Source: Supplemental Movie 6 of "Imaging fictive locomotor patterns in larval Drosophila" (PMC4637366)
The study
The authors image motor neuron activity with a genetically encoded calcium indicator in the isolated central nervous system of third-instar Drosophila larvae, and compare the activity patterns with the body movements of intact, behaving larvae.

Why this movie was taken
It belongs to the behavioural part, in intact larvae; there is no fluorescent reporter to read here. A third-instar larva moves freely on a thin layer of 0.8% agarose in an inverted dish, so that its ventral cuticle is seen. Denticle bands (pigmented rows of hairs near the abdominal segment boundaries) were tracked manually; the distance between adjacent bands measures segment contraction. Three panels show the same moment: Raw (video), Overlay (video with tracked points) and Tracking (points alone on black). The coloured dots form two rows, one on each side of the body; colours repeat and their code is not stated. Clock in seconds, top left, from 0.00 to 4.53 s. The scale bar length is not stated for the movie (1 mm in the related figure). Strain not stated for this larva (Oregon R or OK371-GCaMP were used).

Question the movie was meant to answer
How do the body and its segments move over time, and how do the left and right sides compare along the body?

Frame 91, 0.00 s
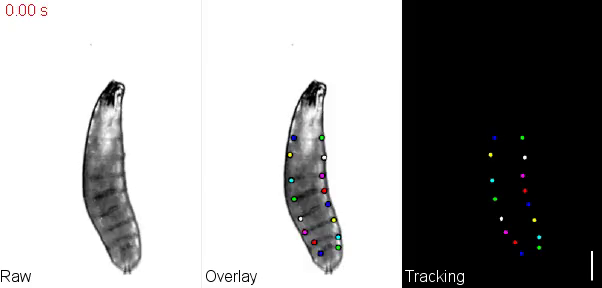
A third-instar larva is a fluid-filled, soft-bodied tube whose body-wall muscles, about 30 per abdominal half-segment, work against internal pressure and the cuticle. Glutamatergic motor neurons in the ventral nerve cord drive these muscles, and central circuits can order the activity even without sensory feedback. From other work, forward crawling is a wave of largely bilaterally symmetric contraction travelling from tail to head, and backward crawling reverses it. Turns and head sweeps come from stronger contraction on one side, mostly in anterior segments. Denticle bands help the ventral cuticle grip the substrate and here act as segment markers: when two bands approach, the segment between them is shortening. Tracking both sides shows whether left and right shorten together.

The larva now holds a gentle bend, its dark mouthparts at the tapered head end and its spiracles at the tail. Eight points per side probably follow the bands of A1 to A8. Through the anterior and middle abdomen, most intervals are shorter on the concave side, so the two sides are at unequal lengths, as expected of a bend. Posterior intervals are generally closer together, which could be a contracted tail or simply shorter segments. One frame cannot separate active contraction from passive bending, nor show whether a wave is under way.

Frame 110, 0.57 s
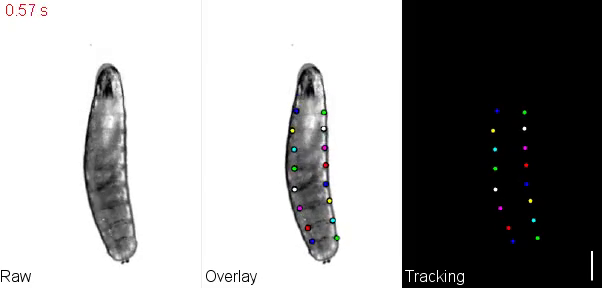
The larva completes most of a forward crawling stride: a wave of segment shortening runs from tail to head. Posterior bands are closest at about 0.09 s, mid-abdominal bands at 0.18 s and anterior ones at 0.30-0.39 s, and each segment re-lengthens behind the wave. Motor neurons are therefore probably firing segment by segment, A8 toward A1, with muscle relaxation and internal pressure re-extending segments afterwards.

The tail moves up first and then stays planted, while the head holds nearly still until about 0.39 s. The head then advances and straightens as the anterior segments lengthen, probably because the mouth hooks have released their grip. Both sides shorten at roughly the same time, although the concave side reaches shorter lengths in the anterior segments, so a symmetric wave is superimposed on the bend.

This settles the first note's doubt: the close posterior bands largely reflected contraction, with a wave already under way, since they spread once it passed.

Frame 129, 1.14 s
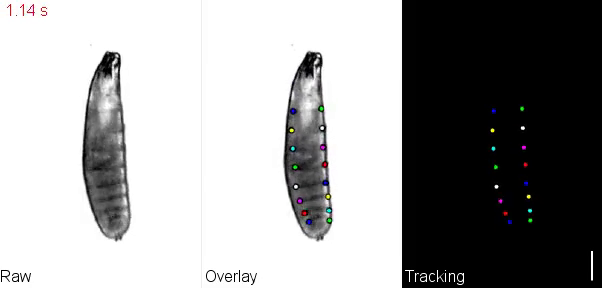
The larva pauses between strides, then starts a second forward wave. Until about 0.9 s the abdomen is almost still, while the head and thorax extend, draw the mouthparts back at about 0.84 s and extend again, tipping toward the concave side. This is probably probing or re-placement of the mouth hooks, driven largely independently of the abdominal wave. The first segment on the concave side finishes re-lengthening, reducing its left-right difference.

From about 0.96 s the tail moves forward while the anterior bands stay put. The last intervals shorten first, and by 1.14 s the next ones forward have joined, so motor activity is probably entering A8-A6 again. Both sides shorten nearly together; the concave side's last interval begins to close slightly earlier, though that lead is small for manual tracking. Tail contraction returns about 1 s after the first, consistent with a rhythmic generator for crawling, but two cycles cannot establish regularity.

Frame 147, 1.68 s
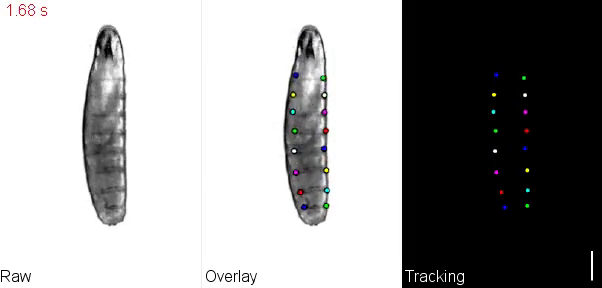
The larva completes its second forward stride as the contraction wave runs through the abdomen into the thorax. The closest bands are in the posterior-middle abdomen at 1.23 s, the middle at 1.32 s and the anterior abdomen by 1.41-1.50 s, about 1.1 s after the same phases of the first stride. The posterior segments re-lengthen while anterior ones contract, with the rear bands nearly stationary, so the tail probably anchors the body as internal pressure and relaxing muscle extend it forward.

The thorax shortens last: the first abdominal bands advance toward a still head, which rounds off by 1.59 s with the mouthparts drawn inside. The head then lunges forward and straightens, suggesting mouth-hook release.

Both sides carry the wave together. Only the first interval again shortens clearly more on the concave side, by roughly a quarter; the second and third reach similar minima on both sides, the concave second about 0.05 s earlier. The first-interval difference has shrunk to about 15% by 1.68 s. By then the tail tip is drawing in and the last interval is slightly shorter on both sides, perhaps the next wave starting before the head has finished extending.

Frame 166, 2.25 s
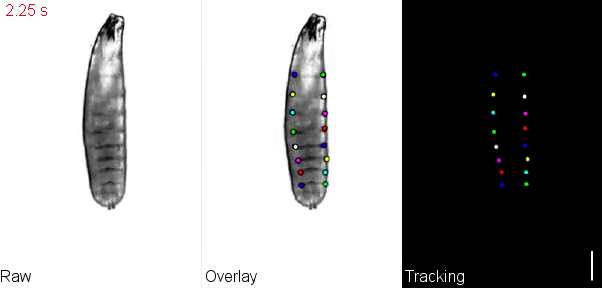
The larva pauses, then launches its third forward wave. Until about 1.98 s the abdomen holds almost constant length while the head works: it extends, draws its mouthparts in by 1.98 s, then extends again by 2.07 s, tipping toward the concave side. The same sequence preceded the second stride, so it is probably a repeated mouth-hook placement that gives the body a front anchor. The head and first abdominal bands then stay put as the tail moves up.

The last intervals shorten from about 2.0 s, almost as soon as the mouthparts re-extend, and are tightest by 2.16 s. By 2.25 s the tail is planted, its last interval is re-lengthening, and contraction has reached the mid-abdomen. This phase again falls about 1 s after the last, which strengthens the case for a rhythmic generator. At the tail the two sides differ by no more than tracking scatter, whereas contraction reaches about one segment farther forward on the concave side, where the third interval is already about a fifth shorter.

The last interval did not shorten further until after 1.98 s, so the wave was not yet starting at 1.68 s, as I suggested.

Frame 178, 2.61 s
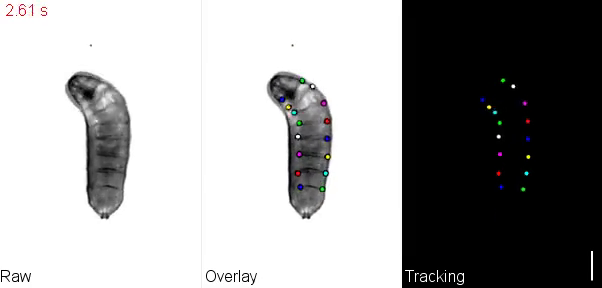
The larva breaks off its third stride and turns, bending its front end sharply toward the side that was convex until now. The wave begins normally at the tail, but fades as it travels: averaged over both sides, the last interval had closed to about 55% of its usual length, whereas the fifth and fourth close only to about 80%. The head draws back from about 2.31 s, before the wave reaches the anterior segments, and at the same moment the tail tip pushes back behind the last band by nearly half a segment, far more than in earlier strides. In those strides the head held still and the first abdominal bands advanced toward it; now those bands stay put, then are pulled back from about 2.49 s. The front anchor has probably been released early, so shortening retracts the head instead of carrying the body forward.

From about 2.46 s, the first interval on the inner side shortens, followed by the second and third, until the first two are about half their 2.25 s lengths and the third about 60%. The second and third outer intervals stay longer, while the first closes late. Anterior motor neurons are therefore probably driven harder on the inner side, with the outer wall relaxed or stretched. The posterior abdomen stays nearly straight and its bands planted, as expected of a turn confined to the front.

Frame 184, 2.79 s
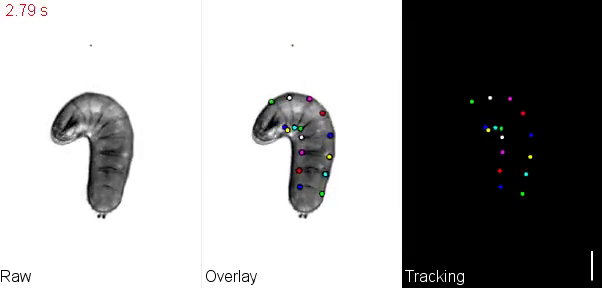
The larva deepens its turn into a near U-shape, swinging the head through roughly 75° in 0.18 s until it points obliquely back toward the tail. The strongest bending spreads rearward: on the inner side the third interval closes early, the first shortens progressively, and the fourth, about A4-A5, closes only from about 2.76 s. All three end at roughly half their 2.61 s lengths or slightly more, while the second is already short and changes little.

The outer wall does the opposite. Its first interval, which had closed late, reopens between about 2.67 and 2.76 s, and the fourth and fifth stretch. Inner motor neurons are therefore probably still driving contraction as outer muscles relax, letting internal pressure stretch that side. Some of the bunching at the inner crease may be passive folding of the cuticle.

The tail barely moves and the rear intervals stay long on both sides, so the back half probably acts as the anchor, with no new wave visible.

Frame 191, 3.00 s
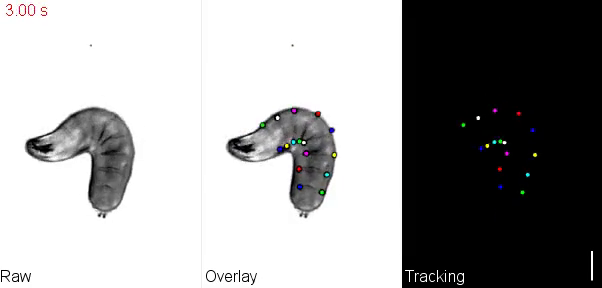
The larva swings its head back out of the U-shape but keeps the turn, moving the bend rearward along the abdomen. By about 2.88 s the thorax elongates and the mouthparts push to the tip. The head ends up pointing sideways, roughly perpendicular to the nearly straight rear body. Relaxing thoracic muscles and internal pressure probably drive this extension.

On the inner side, the first interval reopens to nearly twice its 2.79 s length, while the fourth closes to about half and the fifth shortens late, after about 2.94 s. The outer third, fifth and sixth intervals stretch as the first two shorten slightly. One-sided motor drive is therefore probably spreading toward A5 as the most anterior segment relaxes, though the planted tail and moving front could also shift a passive fold.

From about 2.94 s, the head tip hardly moves and then rounds off as the first abdominal bands edge toward it. This may be a new mouth-hook placement, but no tail contraction yet signals another forward wave.

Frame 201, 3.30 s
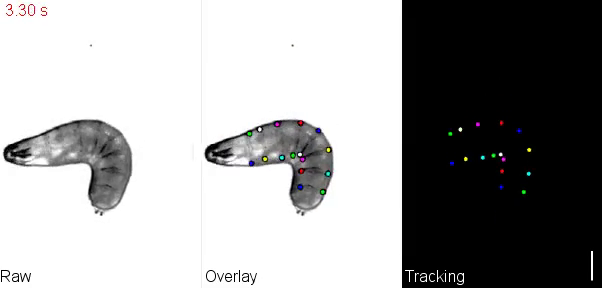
The larva straightens its front half along the new heading and makes one short contraction of its front end on both sides, while the bend shifts rearward again. On the inner side, the first interval has reopened by 3.06 s. The outer second interval dips by about a quarter near 3.09 s, and the first intervals then shorten together, to about 60% on the inner side and half on the outer side by 3.27 s, before the inner one springs open at 3.30 s. After a strongly one-sided phase, A1 motor drive is therefore probably bilateral again, as in the last step of a forward wave, though nothing behind the bend contracted to launch it.

The head extends until about 3.21 s, so any mouth-hook grip around 3.00 s was brief. The tip then almost stops, mouthparts foremost, while the first abdominal bands on both sides advance toward it. This fits a new front anchor with the thorax contracting behind it.

The inner second and third intervals reopen to about twice their 3.00 s lengths and the fourth modestly, while the fifth closes to about half and the sixth shortens by roughly a quarter. Inner drive may be persisting around A5-A7, although pressure-driven straightening in front of a planted tail could also shift a passive crease. Rear bands barely move, and no bilateral tail contraction starts another stride.

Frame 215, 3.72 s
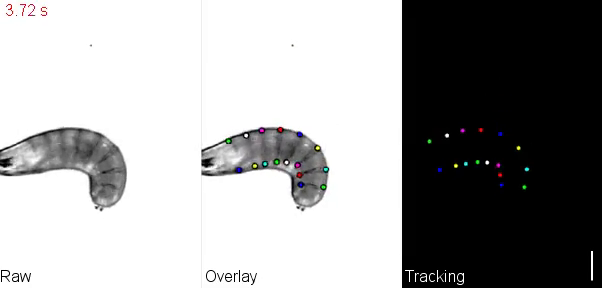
The larva lunges along its new heading, then starts a second short forward wave from inside the bend, which pulls its mid-body after it. The head tip rounds off and draws back its mouthparts at 3.36 s, as the first outer interval reopens, then thrusts out of view by 3.45 s. Any grip at 3.30 s was therefore brief. The visible mouthparts hardly move from about 3.51 s, so the head may be anchored again, though its tip is hidden.

On the outer side the fourth interval closes by about a quarter at 3.66 s, then the third at 3.72 s, with the second still shortening. The inner second and third also shorten, by about a third and a fifth, and the middle bands move forward. At the same time the inner fourth and fifth intervals reopen to about one and a half times their 3.57 s lengths, loosening the sharp crease into a smoother arc. Motor drive is thus probably bilateral in A2-A4 and travelling forward, with the bend as its starting point. This fits earlier work in which, after head sweeps larger than 90°, crawling waves usually resumed within the bend rather than at the tail (PMC3156121).

The inner last interval shortens progressively by over a third, while its outer partner hardly changes and the tail edges forward only late. This looks more like the bend moving rearward than a normal, symmetric tail-first wave, although a one-sided start remains possible.

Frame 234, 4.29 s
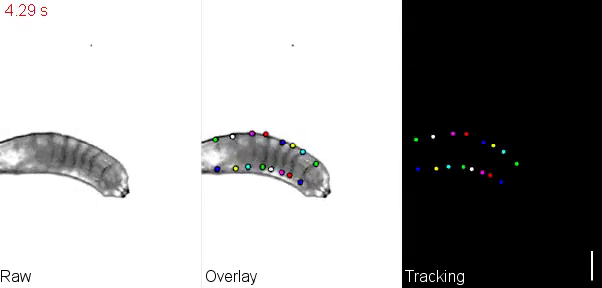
The larva completes the short forward wave that began inside the bend, then starts a tail-first wave that brings its rear into line. The outer second interval is shortest at about 3.84 s and the first at 3.90 s; by then the first interval is shorter by about a third on both sides, while the third and the inner second re-lengthen. Contraction has therefore moved forward on both sides, supporting a return to bilateral drive. The mouthparts then leave view and the first interval reopens, as expected when the head extends.

From about 4.02 s the tail swings around and forward. The last interval narrows on both sides by 4.11-4.20 s and re-lengthens by 4.29 s. By then the outer fifth and sixth are about half their 3.72 s lengths, while their inner partners, already short, change little. Front bands barely move from 4.11 s. The bend thus opens mainly by shortening the stretched outer wall, probably through motor drive.

The inner last interval did not close further until after 4.02 s, so the one-sided start I allowed at 3.72 s is unlikely. Tail contraction returns about 2 s after the last, roughly double the earlier cycle. The rhythm as a whole did not stop, however: the first interval closed on both sides at about 3.27 and again at 3.90 s, so contractions kept recurring ahead of the bend while the tail missed a turn.

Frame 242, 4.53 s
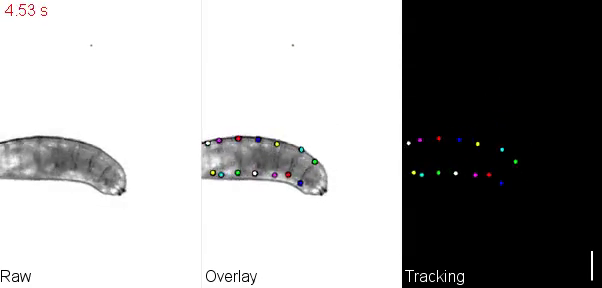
The larva carries its first full wave since the turn almost through the abdomen, in an otherwise normal forward stride. Behind the wave, the sixth and fifth intervals re-lengthen first, then the fourth by 4.50 s and the third by 4.53 s, on both sides. The second stays short, and the first had shortened before leaving view. Contraction takes about 0.3 s from tail to anterior abdomen, much as in earlier strides, so the turn changed when the tail started a wave but not how fast the wave spread. In freely crawling larvae elsewhere, too, the pause between waves varies largely independently of the wave itself (PMC10409504).

The inner side's fifth interval reopens slightly before its partner, a small lead for manual tracking. The rear bands hardly move while the anterior bands shift forward from about 4.41 s, consistent with tail anchoring and pressure-assisted re-extension; the hidden head leaves front anchoring unconfirmed.

The mid-abdomen is now nearly straight, but the outer sixth interval is almost twice its inner partner, so the shortening I credited at 4.29 s opened the bend only temporarily there. The residual bend sits at the rear, under symmetric propagation elsewhere.

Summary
The larva, wild-type Oregon R by the movie's title card, crawls by passing segmental muscle contraction forward along a pressurised body, and it steers by making that contraction one-sided. Motor neurons probably fire from A8 toward A1, and shortened segments re-lengthen behind the wave through relaxation and internal pressure. Two forward strides (0–0.57 s and about 0.96–1.68 s) show the tail moving up first and the head lunging last, with head extension and retraction in between. A third wave starts at about 2.0 s but fades in the mid-abdomen as the head withdraws from about 2.31 s. The larva then turns toward its formerly convex side, reaching a near U-shape by 2.79 s as inner segments shorten and outer ones stretch in front of planted rear bands. The front re-extends along a new heading by 3.30 s while the bend shifts rearward. The front end contracts on both sides at about 3.27 s, and a second short wave runs forward from inside the bend at about 3.6–3.9 s, pulling the mid-body along. A tail-first wave from about 4.02 s brings the rear into line and has nearly crossed the abdomen by 4.53 s.

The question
The movie answers clearly for this larva, but only partly in general, because it shows one animal and one turn. In crawling, left and right shorten nearly together as contraction moves from tail to head. Before the turn their lengths typically differ by only about 10%, much as in the straight forward-crawling larva of Supplemental Movie 5, even though this body is gently bent; side leads are small and close to manual tracking error. In turning (about 2.46–3.30 s) the sides diverge: at 2.79 s the inner first four intervals are only a quarter to two fifths as long as their outer partners. The asymmetry then moves rearward, centred near A5–A6 by 3.30 s and A6–A7 by 3.90 s, while segments in front become more symmetric. A short rear bend remains at 4.53 s. The head and first bands leave view late, and segment length cannot separate muscle drive from passive folding.

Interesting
First, front and tail rhythms come apart after the turn. Tail contractions recur about every 1 s, then skip to about 2 s, yet the first interval closes on both sides at about 3.27, 3.90 and 4.47 s, roughly every 0.6 s instead of every 1.1 s. In other larvae, waves resumed within the bend after head sweeps larger than 90° (PMC3156121), which this turn matches. In the isolated nervous system, a rhythm generator in the most posterior abdominal segments is thought to launch forward waves, and isolated anterior abdominal segments were not rhythmic (PMC9018013), so stretch or other feedback from the bend may help to start a wave mid-body. The timing is clear, the cause a guess. Test: image muscle calcium in turning larvae, with and without proprioceptor silencing.

Second, the crease moves rearward, opposite to the crawling wave. Earlier work attributes this to waves pulling segments around a fixed pivot (PMC3156121). Here it moves from about A1–A4 at 2.79 s to A4–A5 at 3.00 s before any two-sided contraction, so one-sided drive or passive straightening in front of a planted tail must contribute. Test: silence inner-side motor neurons segment by segment during a turn.

Third, the turn cuts into a wave. Shortening weakens from the tail to the mid-abdomen, then the head withdraws and bends. In second-instar larvae, head sweeps began only after the previous wave had ended (PMC3156121). This one event suggests, with moderate confidence, that a turn command can also abort a wave or follow one that fails. Test: trigger turns optogenetically at different phases of the wave.

